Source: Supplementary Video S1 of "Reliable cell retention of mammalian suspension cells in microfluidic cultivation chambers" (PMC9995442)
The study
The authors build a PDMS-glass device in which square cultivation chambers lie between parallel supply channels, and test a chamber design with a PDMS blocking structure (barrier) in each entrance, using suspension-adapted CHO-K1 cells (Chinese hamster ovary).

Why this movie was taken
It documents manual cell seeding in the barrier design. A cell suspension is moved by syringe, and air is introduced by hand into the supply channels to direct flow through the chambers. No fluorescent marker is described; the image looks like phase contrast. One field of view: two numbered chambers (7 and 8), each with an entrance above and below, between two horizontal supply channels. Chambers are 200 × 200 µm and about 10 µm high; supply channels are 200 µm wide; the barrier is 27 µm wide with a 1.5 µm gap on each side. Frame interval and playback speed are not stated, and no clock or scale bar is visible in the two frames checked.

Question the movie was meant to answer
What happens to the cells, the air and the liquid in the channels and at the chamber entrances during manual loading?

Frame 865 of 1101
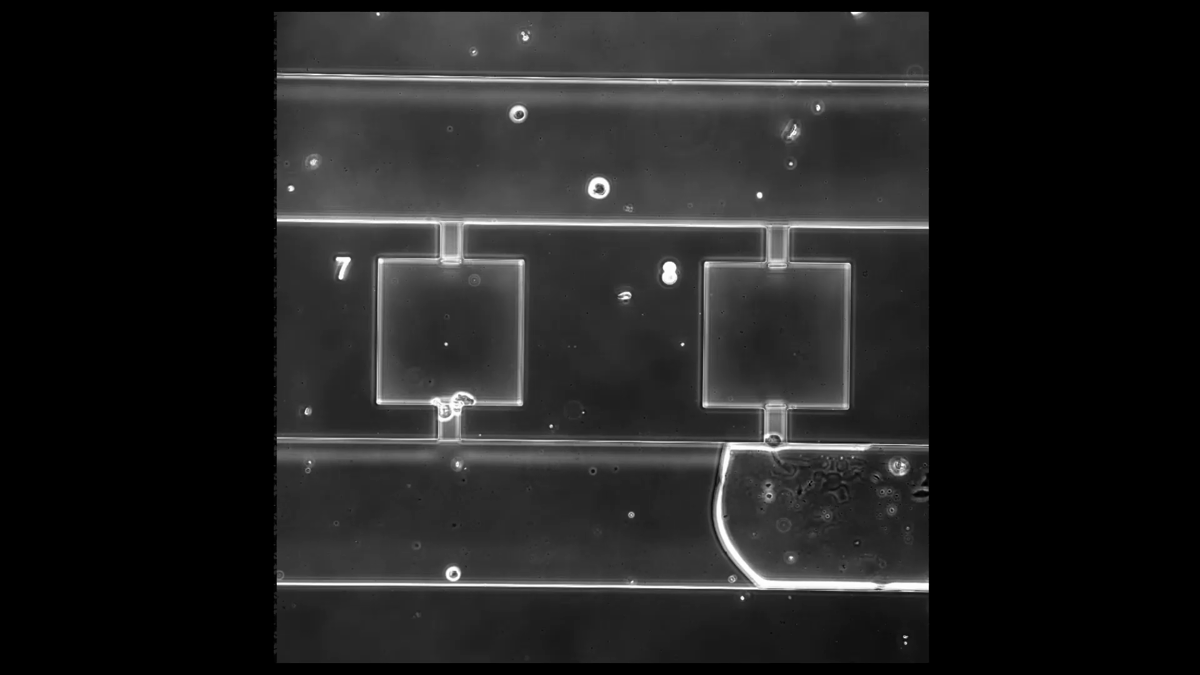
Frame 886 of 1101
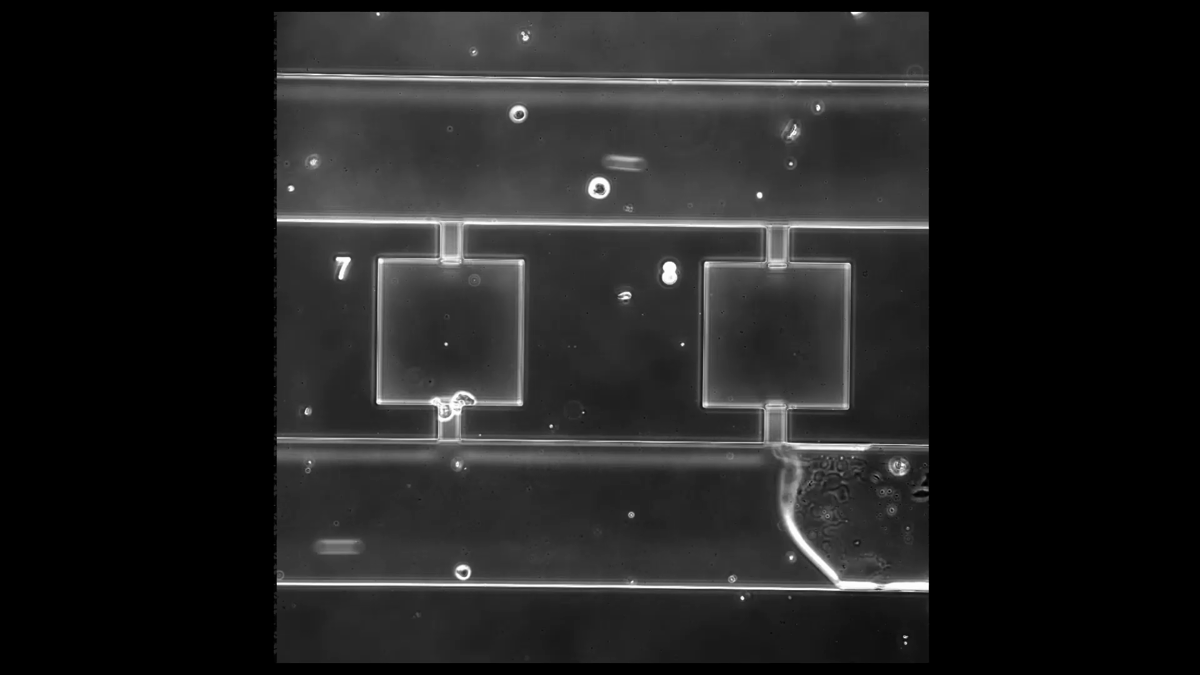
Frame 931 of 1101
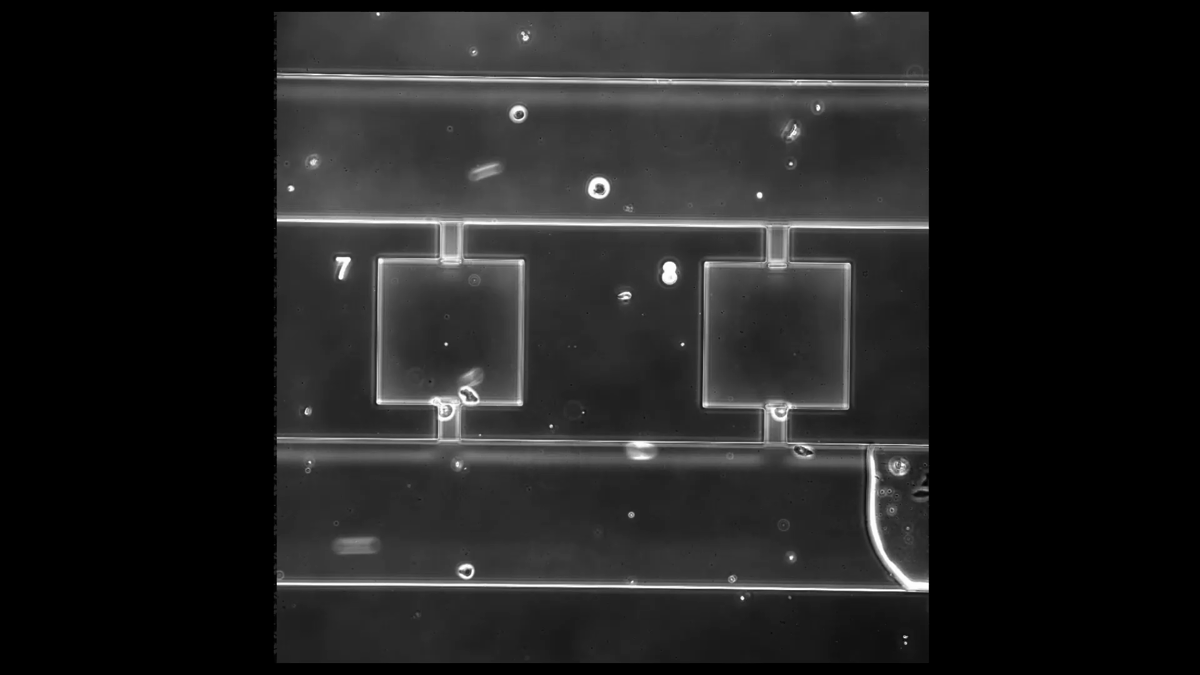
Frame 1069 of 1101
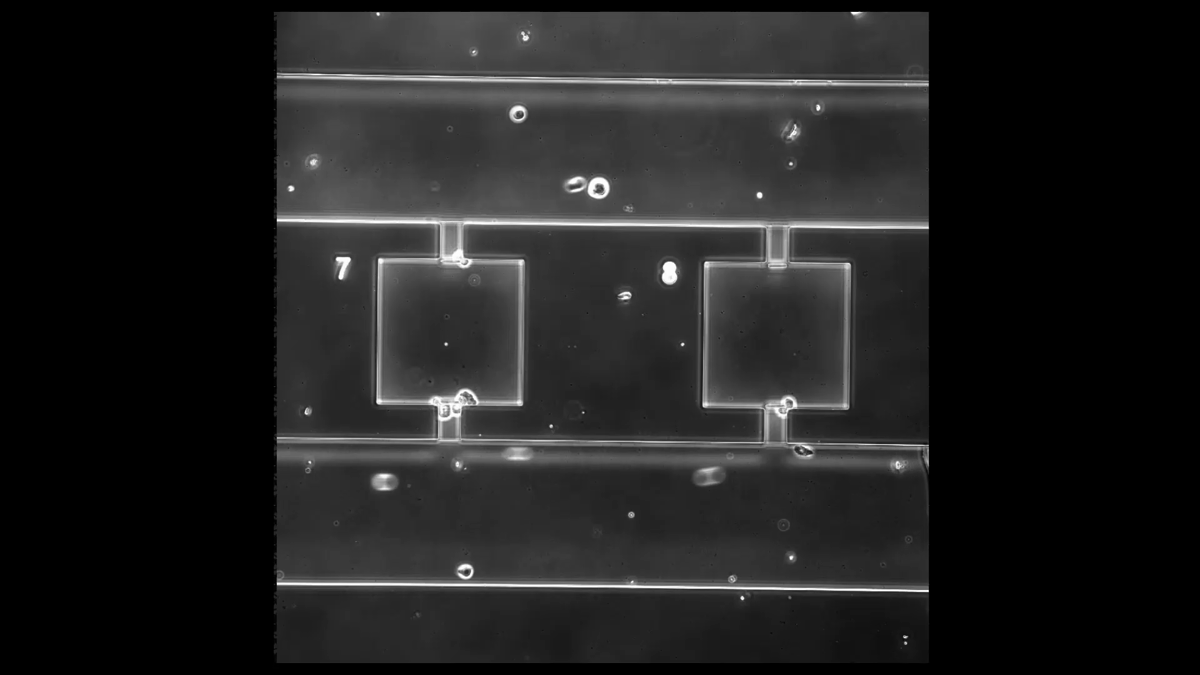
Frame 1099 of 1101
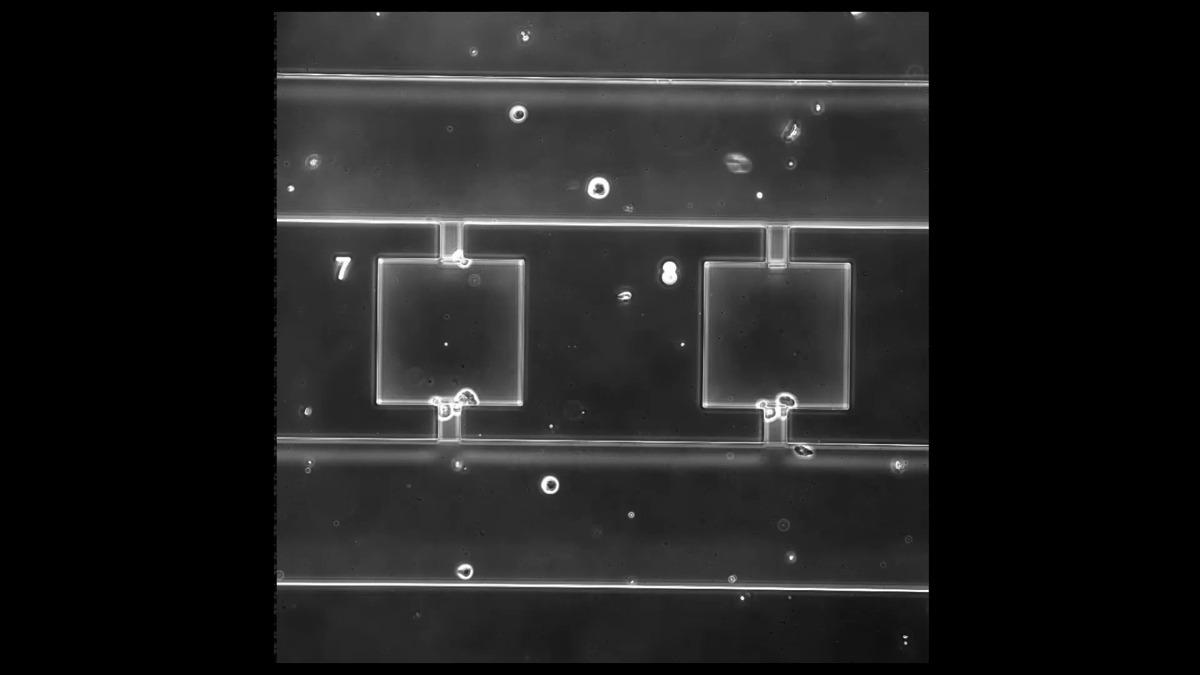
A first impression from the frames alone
Individual CHO cells gate the local flow network by plugging and unplugging barrier gaps. Lower-channel cells look sharp and nearly still when both gaps of barrier 8 are occupied (942, about 1004, 1099). They are streaked when a cell is breaking through or a gap has just opened (973, 1036, 1067-1069). A free cell inside chamber 8 also halts and restarts in step (sharp at 1004). The barrier is described as a structural block, but here trapped cells set the hydraulic resistance, so the flow becomes intermittent even without a change in push. Unrecorded hand pressure is the main alternative. Against it, the changes coincide repeatedly with gap occupancy.

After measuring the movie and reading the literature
Single stuck cells switch local flow off and on
In one movie of hand loading, flow towards a culture chamber nearly stopped each time cells sat in both narrow gaps of its entrance and restarted each time one gap cleared (7 of 7 changes), most likely because air in the channel left the fluid little other way out.

What cannot be tested comes first. Hand pressure was not recorded, there are no tracer beads, and none of the four other movies shows loading. That flow would be intermittent under a truly constant push is therefore inferred. The claim concerns one chamber in one movie, plus one episode at its neighbour.

During loading, air fills the downstream part of the lower channel, and suspension is meant to leave through the chambers. Each entrance has a barrier with a narrow gap on either side. I tracked cells in the lower channel and scored both gaps of chamber 8 in each image. With a gap free, cells moved 6.6-25.6 pixels per playback frame; with both filled, 0.4-2.0. From 941 to 1099, 7 of 7 gap changes (four plugs, three openings) came with the expected change in flow within about one captured image. Six are read from channel cells and one, at 987, from the free cell inside the chamber. The openings and plugs include two the first reader missed, at 1083 and 1099. A cell that passed without lodging caused no lasting stop. Chamber 7 shows one similar episode at 811-871.

Hand pressure is the main rival. An upper-channel cell could be followed through four of the seven changes and mirrored none. In one window, 955-967, a cell upstream of chamber 7 moved about twenty times faster than one farther along the same channel. In plugged periods the remaining motion is close to the creep of the air front, which stood still while chamber 8 was first reopened.

Some measurements go the other way. The front jumped at 723-745 with no gap change and again as chamber 8 opened at 1019, so a push may have helped that opening. Speed varied from 13.3 to 21.5 within the same gap state. Upper-channel speed fell from about 20 to 5.9 for no identified reason. The flow balance between channel and chamber is off by about four-fold.

The paper describes the intended flow path and the squeezing of cells, but the passages and Figs 1-3 I read do not report plugging or intermittent flow. The image of Fig. S2, which draws this procedure, could not be opened. The physics is known: a trapped cell raises trap resistance and diverts flow (PMC9416254), and soft particles transiently block constrictions (PMC5605504). This is a clear new example of a known effect, with practical use for gentler and more even loading (inference). Coupling between neighbouring chambers rests on one event.

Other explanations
1. Hand pressure as sole cause of the 7 changes, about 5%. For: manual, unrecorded push; front jump at 723-745 (291 to 353 px) with both chamber 7 gaps filled; upper-channel speed fell about 3.5-fold between 921-949 and 1019-1069. Against: upper cell mirrored 0 of 4 changes; opposite speeds on either side of chamber 7.

2. Mixed: cells cause the stops, but a push caused or helped at least one of the 3 openings, about 30% (overlaps the best explanation). For: front jump at 1019. Against as a general account: front still at 973.

3. Meniscus pinning or air compliance, about 5% for 941-1099, likely for the 723 and 877 jumps. Against in the later window: only creep while plugged, and fast flow with a still front at 973-983.

4. Playback or splice artefact, under 2%: frames repeat, but objects in one frame move at very different speeds.

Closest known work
Nearest: PMC9416254 (opened): a trapped cell raises the resistance of its trapping channel significantly, so the next cell goes elsewhere. Same: one cell sets local resistance and redirects flow. Different: stable traps with a bypass, no release and restart.
PMC5605504 (opened): soft particles cause transient partial blockage, pressure rise, dislodging and flow redistribution. Different: about 700 µm capsules in a single capillary at fixed flow.
PMC9803713 (title and abstract only): discontinuous clogs of rigid particles in parallel tapered channels. PMC13334891 (title and abstract only): transient flow interruption in single capillaries.
Left as new: only the setting, a repeated plug-and-release sequence by CHO cells at a two-gap barrier with an air-blocked channel.

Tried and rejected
Global pressure for every stop: rejected by opposite behaviour in one channel and by the upper-channel cell (0 of 4). Mass balance in the open state: tried, not closed (about 4-fold). Upper cell as control at 1019: unusable, it was still entering the image at 1015; at 973 and 987 no upper cell was visible. Faster flow in chamber 7 after the 941 plug (about 5 to 8.8 px/pf): not used, the cell was nearing the outlet. A speck right of chamber 8 turning back after 1019: may be drainage or local circulation. Not runnable here: recorded constant pressure, tracer beads, a second loading movie.

